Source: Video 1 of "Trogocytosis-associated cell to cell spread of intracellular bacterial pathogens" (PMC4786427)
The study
The authors use Francisella tularensis, a bacterium that lives and replicates inside macrophages, to study how an intracellular pathogen comes to infect new host cells. They combine live imaging, flow cytometry and mouse infection.

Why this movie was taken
It is part of the first, descriptive live-cell imaging of infected cultures. J774A.1 mouse macrophage-like cells were infected in a synchronised way with GFP-expressing F. tularensis (live vaccine strain, multiplicity of infection 500). After a short incubation the medium was replaced with medium containing gentamicin, an antibiotic used to kill bacteria outside the cells. Green is the GFP of the bacteria; red is the bright-field image of the cells, not a fluorescent marker. Single panel, 40x objective, one image every 5 min. The printed clock is hours:minutes after inoculation and runs from 19:35 to 25:30 (72 frames). No scale bar is given. The caption points to an infected macrophage at top middle in the opening frame.

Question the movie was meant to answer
Over several hours, how do infected and uninfected macrophages behave, and where are the bacteria found over time?

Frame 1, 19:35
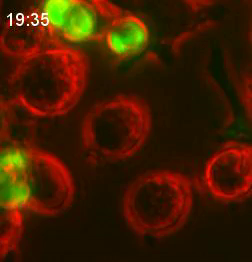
Macrophages normally engulf and digest bacteria, but F. tularensis turns them into a place to grow: in other work it escapes the phagosome within hours and multiplies in the cytosol. The open question is how the progeny reach new hosts. A dying cell could release bacteria to be engulfed afresh, or bacteria could pass between living cells that touch. Gentamicin should hamper the first route by killing exposed bacteria, while those inside cells are largely protected, so following GFP over time asks where the bacteria stay and whether they appear in new cells.

At 19:35 the infection is advanced and very uneven. A few macrophages are packed with GFP-expressing bacteria, too dense to resolve singly, which most likely reflects many rounds of replication after the original uptake. In the infected cell at top middle, the bacteria fill the periphery around a darker zone, probably the nucleus or another excluded region. This cell is compact and round, possibly from late infection stress, though one frame cannot show whether it is dying. Most neighbours are larger, with intact outlines and no detectable GFP, so potential hosts remain. At the left edge, a heavily loaded cell lies against a macrophage whose body is largely GFP-free; a contact where transfer could occur, but none is shown yet.

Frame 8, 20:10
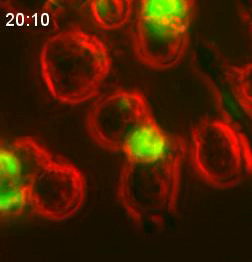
A bacterial foothold appears in a new host while its likely donor remains whole. The compact infected macrophage from top middle travels to the GFP-free central macrophage, touches its edge by 19:50 and overlaps it at 20:00 as that cell reshapes. By 20:05 a small, faint GFP focus sits in the central cell's margin, and it is still there at 20:10, apparently inside the outline. Bacterial growth is too slow to build such a focus in minutes, so a few bacteria have probably arrived ready-made.

The donor stays rounded and packed with GFP, with no sign of bursting. Contact followed by transfer fits trogocytosis, in which one live cell takes a piece of another's membrane and cytoplasm, here perhaps with bacteria. The handover itself is not resolved, and the focus first appears on the side facing the upper-left macrophage rather than at the donor's border, so another source, loose bacteria or bacteria previously out of focus remain possible.

The upper-left macrophage also changes. It is GFP-free until 19:55 beside the heavily loaded cell at the top, then shows a weak, diffuse GFP trace on that side from 20:05. This is a second possible transfer, much fainter than the central focus. The left-hand pair touches without clear transfer, so contact alone may not suffice.

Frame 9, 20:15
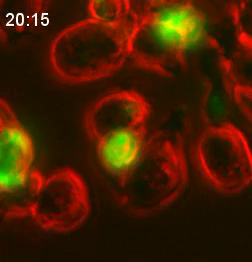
The new GFP focus stays with the central macrophage while the donor shifts, supporting the idea that these bacteria belong to the recipient. In five minutes the donor slides about three-quarters of its own diameter along the central cell's lower edge, yet the focus remains faint in the granular cytoplasm on the opposite side, so it is not simply glare from the donor. It does not brighten, as expected if a few bacteria arrived together and have had no time to multiply. The donor remains round and full of bacteria, wedged between the central cell and the larger macrophage below; active crawling and pushing by these neighbours could both move it.

At the left edge, the broad contact between the loaded cell and its neighbour opens up. A small rounded body, perhaps a retracting protrusion or the edge of another cell, lies between them without detectable GFP, and the neighbour's body also stays GFP-free. Macrophages can evidently touch and largely disengage without visible transfer, so contact alone does not guarantee infection.

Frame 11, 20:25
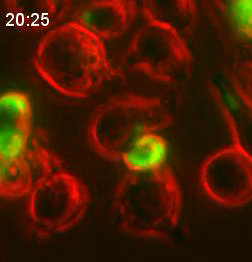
The infected donor stays motile and intact while the recipient keeps its small bacterial cargo. The donor slides about one diameter along the central macrophage between 20:20 and 20:25, wedged against the larger cell below. Its GFP now forms a crescent around a darker zone, with no spill outside. The faint focus shifts toward this contact and does not brighten, perhaps carried as the recipient spreads a flap past the donor. Lying beside the donor, it is now harder to assign to the recipient from this frame alone.

Heavy infection does not immobilise macrophages: the loaded cell at the top pulls quickly away from its neighbour by 20:20, and that neighbour shows no detectable GFP. The upper-left macrophage ruffles on one side, briefly reaches the central cell and withdraws; it still carries its weak, diffuse GFP trace on the ruffling side, but no compact focus. At the left, a GFP-free lobe reaches the loaded cell at 20:20, and by 20:25 a separate rounded cell lies there, so another macrophage has probably squeezed in between rather than the old pair rejoining.

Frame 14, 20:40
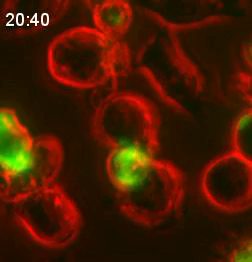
The central macrophage now looks like the true owner of the small bacterial focus, resolving the doubt at 20:25. At 20:30 it stretches out with the donor against one end, and the focus lies inside its own outline, separated from the donor by a visible boundary. As the donor slides back beneath it by 20:40, the focus stays near their contact without clearly brightening, so there is still no sign of growth in the new host.

The donor's GFP looks more mottled by 20:40, but shows no spill that would suggest lysis. The larger macrophage below now curves around one side of it, giving a broad contact that could permit another exchange, or simply overlap; no separate focus has appeared in that cell.

The heavily loaded left-hand cell reaches the recipient's opposite tip at 20:30, then withdraws, leaving no detectable GFP there. The small infected cell at the top comes to rest against the upper-left macrophage, which keeps its weak, diffuse GFP trace without forming a compact focus; the trace preceded this contact, so the small cell need not be its source.

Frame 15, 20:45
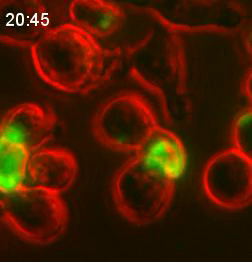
The central macrophage keeps its bacteria after the donor moves off, the clearest evidence yet that they changed hosts. The donor slides about one diameter to the opposite side of the junction between the central cell and the macrophage below, still touching both. The faint GFP focus stays behind at the central cell's lower margin, now well separated from the donor and no brighter, so still without evident growth. The donor keeps a continuous outline around its dense bacteria, so the recipient gained bacteria without visible donor lysis. The lower macrophage rounds up and shows no separate focus despite its broad contact.

At the left edge, GFP now also fills the base of a curved lobe above the loaded cell. This could be that cell's own extension or an overlapping neighbour, so it is not yet a second transfer. The upper-left macrophage shifts away from the central cell, trailing thin strands that are probably retracting membrane, and its weak GFP trace moves with it, as expected if the signal belongs to that cell. The small infected cell elongates along its upper side.

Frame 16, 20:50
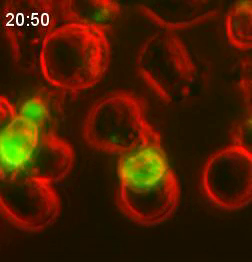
The heavily loaded left-hand cell is reorganising rather than visibly bursting. As it shifts upward within five minutes, the GFP at the base of the curved lobe becomes a compact, rounded body packed with bacteria at its upper end, and the lobe's broad outline disappears. This could be a bacteria-filled protrusion rounding up or pinching off, or a second small infected cell that had been overlapping; a connection cannot be resolved, so transfer is not shown. Short strands trail from the loaded cell's lower end toward its neighbours, probably retraction fibres still holding old adhesions. Those neighbours gain no distinct GFP focus.

The central macrophage again keeps its faint focus, which moves with its lower margin as the cell reshapes, strengthening its assignment to this host. The donor slides back into the junction, round and still full of bacteria, linked to the central cell by folded membrane. Repeated contact has produced no second visible focus there, nor one in the macrophage below.

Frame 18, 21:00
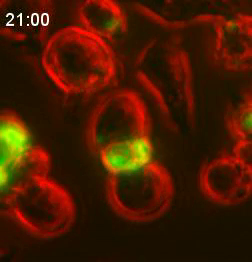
The bacteria-packed donor is pliable rather than failing. It slides along the junction by 20:55, then flattens by 21:00 into a band between the central macrophage and the one below, as those two close around it. Squeezing by these neighbours, its own crawling, or both could do this. Its GFP separates into two dense regions within a continuous outline, probably bacteria displaced around the nucleus or a fold, with no spill. The recipient's faint focus stays at its far lower margin, clearly apart from the donor at 20:55 and still no brighter, so these bacteria persist without visible growth.

At the left, the separate bacteria-filled body is gone by 20:55, and the loaded cell has a broad GFP-rich cap there instead. A protrusion drawn back in, or a small cell overlapping again, now fits better than lasting pinching-off. The GFP-free neighbours pressed against it gain no distinct focus. The upper-left macrophage keeps only its weak, diffuse GFP trace beside the small infected cell.

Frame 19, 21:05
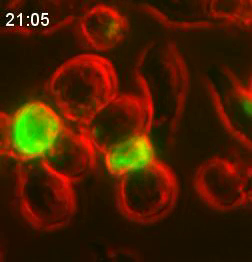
The heavily loaded left-hand cell pulls itself into one compact, motile body, and its infected cluster meets the central one. It moves fully into view within five minutes as a single rounded cell, with dense bacteria around a dimmer centre and a continuous outline. No second GFP-rich body remains beside it, which favours a retracted protrusion over pinching-off, although a small overlapping cell could have left the field.

The neighbour pressed against it spreads toward the central macrophage and shows a trace of GFP near the contact. This is a candidate for transfer, but glare from the packed cell could explain it, so it must persist after they separate.

The central macrophage keeps its faint focus at its left margin, now well clear of the flattened donor and still not brighter. The upper-left macrophage moves down to touch this recipient, leaving the small infected cell behind, and its weak GFP trace now lies toward this new contact. No new compact focus appears in either cell.

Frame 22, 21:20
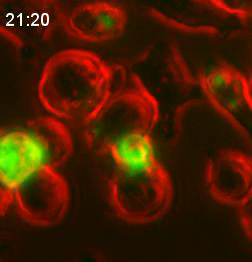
The possible second transfer at 21:05 does not hold up. By 21:10 the heavily loaded left-hand cell pulls away and its neighbour rounds up with a GFP-free interior, so the earlier trace was probably glare or overlap. The loaded cell presses back against it by 21:15, and still no separate focus is visible there.

The central macrophage keeps its bacteria while remodelling its edge. At 21:15 the faint focus lies out in a thin flap near the left-hand neighbour, then is back at the body's margin by 21:20. Bacteria carried in a mobile protrusion could be exposed to another host, but no onward transfer is seen, nor any clear growth.

The donor recovers from its flattened shape to a compact sphere, so the squeezing was reversible and its boundary is probably intact. GFP along the top of the macrophage below cannot be separated from donor overlap. On the right, a moderately infected cell moves into view with two GFP foci by 21:20; how it was infected is unknown.

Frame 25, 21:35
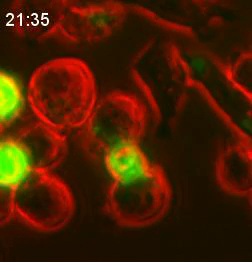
The recipient keeps its bacteria through a rapid cycle of spreading and rounding, and may be receiving more. By 21:25 the central macrophage flattens and extends toward its left-hand neighbour, and at 21:30 the faint focus lies near that contact, with a dim band of GFP running from it toward the donor. By 21:35 the cell has contracted, probably through cortical actomyosin, and the focus returns to its left margin. The focus is not clearly brighter and the neighbour gains no distinct GFP, but faint GFP remains in the central cell where it meets the donor. A second uptake, a thin donor extension or glare could each explain this.

From 21:30 a dense GFP lobe at the donor's base also reaches onto the macrophage below. The donor may be pushing bacteria-filled cytoplasm into this contact or merely overlapping it; only separation would show transfer.

A second packed macrophage enters at the left edge by 21:30, reopening the possibility that the bacteria-filled body near the left-hand cell was another infected cell, not its protrusion. The right-hand infected cell stretches, carrying its GFP foci apart; their dimming probably reflects flattening or focus rather than bacterial loss.

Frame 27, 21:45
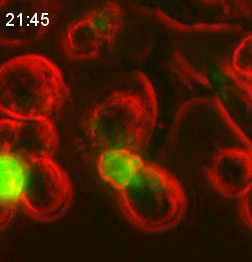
The macrophage below the donor now becomes a serious candidate for a second new host. The GFP lobe at the donor's base separates by 21:40 into a distinct patch at the contact, and by 21:45 weaker GFP extends under the lower cell's upper margin as that cell elongates away. Bacteria taken in with donor cytoplasm would fit, but the cells still touch, so an overlapping donor lobe is not excluded.

The donor also changes: its GFP becomes dimmer and patchier, and its smooth outline turns lobed by 21:45. Blebbing, loss of material to neighbours or early damage could explain this, though dimming may partly be focus. Its outline remains continuous, without a visible burst.

The central recipient lies against a broad, flat sheet that probably belongs to a thinly spread neighbour. Its original focus stays at the margin away from this sheet without growing, while dim GFP persists in the part touching the donor, so a further load there remains possible. At the left, the upper-left macrophage settles onto its neighbour, still with a weak, diffuse trace; neither shows a distinct focus despite the loaded cell pressing nearby.

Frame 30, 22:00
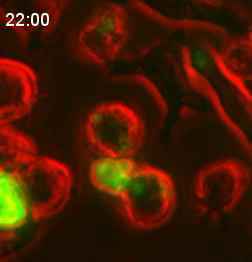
The macrophage below the donor now looks like a second new host. Its GFP patch, touching the donor at 21:50, becomes a distinct focus deeper within its outline by 21:55 and remains there at 22:00, with weaker GFP along its far margin. Inward movement of bacteria taken up with donor material would fit trogocytosis, but an underlying donor lobe remains possible while the cells touch. The donor regains a smoother, continuous outline, making irreversible blebbing less likely; its dimmer GFP could reflect lost bacteria, spreading or focus.

The central recipient also holds more than before. As it rounds up by 22:00 it keeps its original focus, and a second faint GFP cluster stands clear of the donor at its opposite lower margin, where dim GFP had marked their contact. Uptake of a second load is more likely than growth, because the original focus changes little, although a shift of focus could contribute. The upper-left macrophage presses against the original focus at 21:55, then withdraws within five minutes with no new focus, so no onward transfer is evident.

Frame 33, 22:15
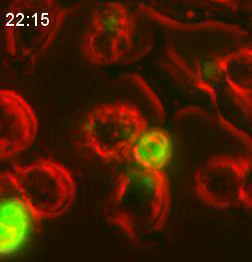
The macrophage below the donor keeps GFP after the donor moves aside, strengthening the case for a second new host. Its internal focus is still distinct at 22:05, with a second GFP patch along its far upper margin, too far from the donor to be simple glare. Both are obscured as the donor slides across at 22:10, and by 22:15 GFP remains at the lower cell's upper margin, separated from the donor by a visible boundary. The lower cell elongates meanwhile, so the two patches may have merged or left focus. The cells still touch, so full separation remains the decisive test.

The donor becomes a smooth, compact sphere with bright GFP around a dimmer centre. Its earlier dimming therefore probably reflected shape or focus more than bacterial loss, and visible lysis remains absent.

The central recipient ruffles its edge while retaining its original focus. The fainter GFP on its opposite side also persists, favouring a second cargo over a passing focus effect, though its arrival was not resolved. At the left, neighbours rearrange around the loaded cell without gaining a distinct focus.

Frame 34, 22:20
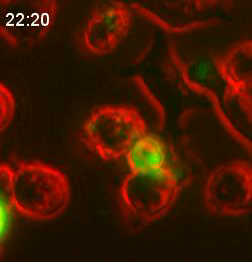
The macrophage below the donor contracts from its elongated shape into a rounder body within five minutes and draws up against the donor, its upper margin now cupping the donor's base. GFP runs along this margin and reaches the lower cell's upper shoulder, beyond the donor's outline. That reach supports bacteria in the second host's edge, but the tighter contact blurs the boundary seen at 22:15, so a spreading donor lobe or glare remains possible. The donor's brightest GFP now faces this contact, perhaps because bacteria-filled cytoplasm is pressed there; its outline stays round, without visible lysis.

The central recipient barely moves and keeps its original focus on the side away from the donor, with the fainter cargo opposite. Neither clearly brightens, so growth is still not evident.

At the left, the heavily loaded cell slides mostly out of the field. Its neighbour, after more than two hours of repeated contact, rounds up with no distinct GFP inside, reinforcing that prolonged touching does not guarantee transfer.

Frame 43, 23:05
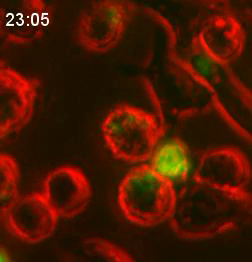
The macrophage below the donor now holds bacteria of its own, making a second new host likely. As the donor moves to one side, GFP stays within the lower cell: by 22:45 it lies toward the side away from the donor, and at 23:05 it spreads through the upper cytoplasm behind a clear boundary. An overlapping donor lobe no longer fits well, although the cells still touch. The donor remains round, GFP-rich and without visible lysis, so transfer from a living cell fits best, even though the handover was not resolved. The central recipient keeps several GFP clusters; even with the donor set apart at 22:40 it holds about six times its signal at 20:50. That gain came mostly by 22:00, through clusters added beside the donor, and is flat since, so a second load fits better than growth.

At the left, a GFP-free macrophage, probably the loaded cell's long-term neighbour, becomes smooth and round by 22:40 and is replaced between 23:00 and 23:05 by two touching cells, each about half its volume. This fits mitotic rounding and division. Neither apparent daughter has detectable GFP, so the uninfected population can renew itself beside infected cells. A cell at the field's edge, touching the dividing one, shows a few faint GFP foci from 22:50; how it was infected is unknown.

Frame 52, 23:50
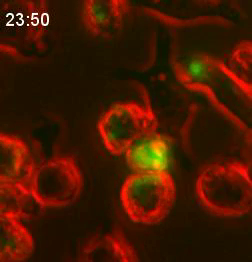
Both new hosts keep their bacteria while the donor stays alive-looking beside them. The donor moves into line between them by 23:15 and presses onto the lower macrophage, where dense GFP obscures their boundary until about 23:35. By 23:45 a continuous border separates them again, and GFP remains in the lower cell's upper cytoplasm. Its bacteria thus persist, without clear growth or proof of another handover. The donor stays packed with bacteria without visible lysis, and the central recipient keeps scattered GFP at a steady level.

At the left, the apparent daughters lose their smooth, round form by 23:15, then ruffle, stretch and spread. This fits renewed adhesion and motility after division. They remain without distinct GFP. A macrophage beside them at the field's edge does carry bacteria: scattered GFP is visible in its granular cytoplasm from 23:25, far above the daughters' background. Its infection was not seen.

Near the upper right, a GFP-free macrophage crosses the infected site by 23:20, then another contact occurs by 23:45, yet the bacterial cluster stays behind each time. That cluster slowly brightens over this interval, which could be growth, clustering or focus. Contact still does not guarantee transfer.

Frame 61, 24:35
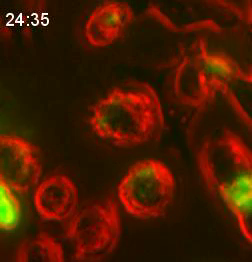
The donor finally leaves both new hosts, and both keep GFP without it: the decisive test the earlier contacts could not provide. Still smooth, round and packed with bacteria, it stands just off both cells at 24:05, presses once more against the lower host's side at 24:10, and by 24:15 has crossed a clear gap to the macrophages on the right. The lower cell retains GFP in its upper cytoplasm, and the central cell keeps scattered GFP near one margin, so overlap or glare from the donor no longer explains either signal. A living, mobile donor seeding two neighbours fits best, although neither handover was resolved. Neither host clearly brightens, so growth remains unproven.

The donor overlaps a right-hand macrophage at 24:15, but the two cells there at 24:25 show no distinct GFP. The bacteria-rich body against an elongated macrophage at 24:35 may be the donor or another infected cell, so a third transfer is not established. At the left, a heavily loaded cell returns and presses against two macrophages. The one above it already carried scattered GFP before this contact and keeps it; the smaller one remains GFP-free. Contact thus gives no visible new transfer here.

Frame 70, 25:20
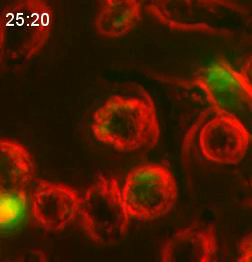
Both new hosts hold their bacteria without the donor, so they look stably infected rather than briefly marked by contact. The central macrophage keeps GFP clustered along one margin as it ruffles, and the lower one stays round with GFP in its upper cytoplasm. The lower host's signal is essentially level after the donor's departure, and the central one fluctuates without a lasting rise, so loads acquired around 22:00 persist but do not visibly grow. Slow replication, killing balancing growth, or poor sensitivity to a few bacteria could explain this.

From 24:50, mobile macrophages press against the lower host in turn without gaining a distinct focus, so it passes on nothing visible. The bacteria-rich body on the right is gone by 24:40, and its possible third transfer cannot be followed.

At the left, the loaded cell slips out of view and returns by 25:15. Its upper neighbour keeps faint scattered GFP while the loaded cell is largely absent, so that signal is its own and not glare. At the upper right, the bacterial cluster spreads and shifts with its elongated host without a visible burst, and its GFP keeps increasing. Here bacterial growth is plausible, though gathering of scattered bacteria or better focus could contribute.

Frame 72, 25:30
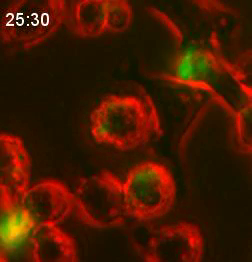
The movie ends with both new hosts still carrying bacteria, while a heavily infected macrophage shows again that a contact need not transfer anything. The loaded left-hand cell climbs across its GFP-free neighbour by 25:25, overlapping it broadly, then lies beside the lower left cells by 25:30. The cell in the neighbour's place shows no distinct GFP, so this close encounter leaves no visible foothold, although a few bacteria could escape detection.

The central macrophage keeps GFP along its ruffled margin and the lower host keeps it in its upper cytoplasm, neither clearly brighter. The upper-right host reshapes, and its bacteria shift from a broad mass around a darker zone into two denser regions, without visible lysis. At the top, a faintly GFP-positive cell site becomes two touching cells with weak signal near their contact; its ownership is unresolved.

Overall, the movie best supports occasional transfer from a living, motile macrophage. Trogocytosis is a plausible route; later work instead describes macrophages engulfing a portion of a live infected cell, with bacteria arriving in double-membrane vacuoles (PMC6499538). Telling these apart would require labelled donor membrane and cytoplasm followed into recipients together with bacteria.

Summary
F. tularensis multiplies inside macrophages, largely sheltered from gentamicin, and its GFP shows which cells hold bacteria. At 19:35 a few compact macrophages are packed with bacteria, while the central and lower macrophages show none. The top-middle infected cell reaches the central macrophage by 19:50, and a faint GFP focus appears in that cell by 20:05. The focus stays with the central cell when the donor shifts away at 20:45. From 21:30 to 22:00, during renewed close contact, a second GFP cluster appears in the central cell beside the donor, and GFP becomes distinct inside the lower macrophage (21:55–23:05). The donor squeezes, flattens and rounds again without visible lysis, then leaves both cells by 24:15. Both keep GFP to 25:30, without clear growth. Ready-made bacteria therefore probably passed during contact with a living donor. Trogocytosis, the taking of membrane and cytoplasm from a live cell, is a plausible route, but no handover was resolved. Many other contacts transferred nothing visible, though two further macrophages carry fainter GFP of uncertain origin.

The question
The movie answers the question partly. Infected and uninfected macrophages both crawl, reshape and touch repeatedly, so heavy infection does not immobilise its host. Bacteria stay mostly in the cells that were already packed, but also appear in two initially GFP-free neighbours of one donor. Frames 19:35, 20:05 and 20:45 show this for the central cell; 21:55, 23:05 and 24:15–25:30 show it for the lower one. GFP remaining after the donor leaves argues against overlap or glare. The upper-left macrophage also gains a weak, diffuse trace by 20:05 beside another loaded cell, and a left-edge macrophage shows scattered GFP from 23:25. The movie does not settle the mechanism: membrane exchange is unlabelled, images are five minutes apart, and the first focus appears on the side away from the donor, so uptake of loose bacteria, another source or events out of focus remain possible. One donor cannot give a frequency.

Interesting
1. The new hosts gain bacteria in steps rather than by visible growth. The central cell's first focus barely changes from 20:05 to 22:25, yet the cell's total GFP rises about sixfold between 20:50 and 22:40, mostly through clusters added by 22:00 beside the donor. After the donor leaves, neither host shows a lasting rise. Meanwhile the upper-right infected cell's GFP at least doubles between 21:15 and 25:30, so growth should be detectable here. Transferred bacteria may be lagging: in other work they pass through a vacuole with the same timing as engulfed bacteria, and most are viable (PMC6499538). Confidence is moderate, given focus changes. Confocal counts with a viability or division reporter would test it.

2. Transfer looks uneven: one donor apparently supplies two neighbours, one of them perhaps twice, while a GFP-free macrophage pressed against the loaded left-hand cell for more than two hours gains no clear focus. Donor surface state, recipient activity or chance could explain this. Confidence is low with so few cells and with faint traces elsewhere. Tracking many contacts with differently labelled donor and recipient membranes and cytoplasm would show what predicts bacterial transfer; later work by the same group found that trogocytosis accompanies transfer but reports that it does not cause it (PMC6499538).

3. A GFP-free macrophage probably divides beside infected cells: it rounds by 22:40, and between 23:00 and 23:05 two touching cells of about half its volume replace it. Division could renew the supply of hosts, and in infected cells might share out bacteria. I am fairly confident, though not certain without a nuclear label. Histone-labelled macrophages would confirm mitosis and compare division rates with infection.

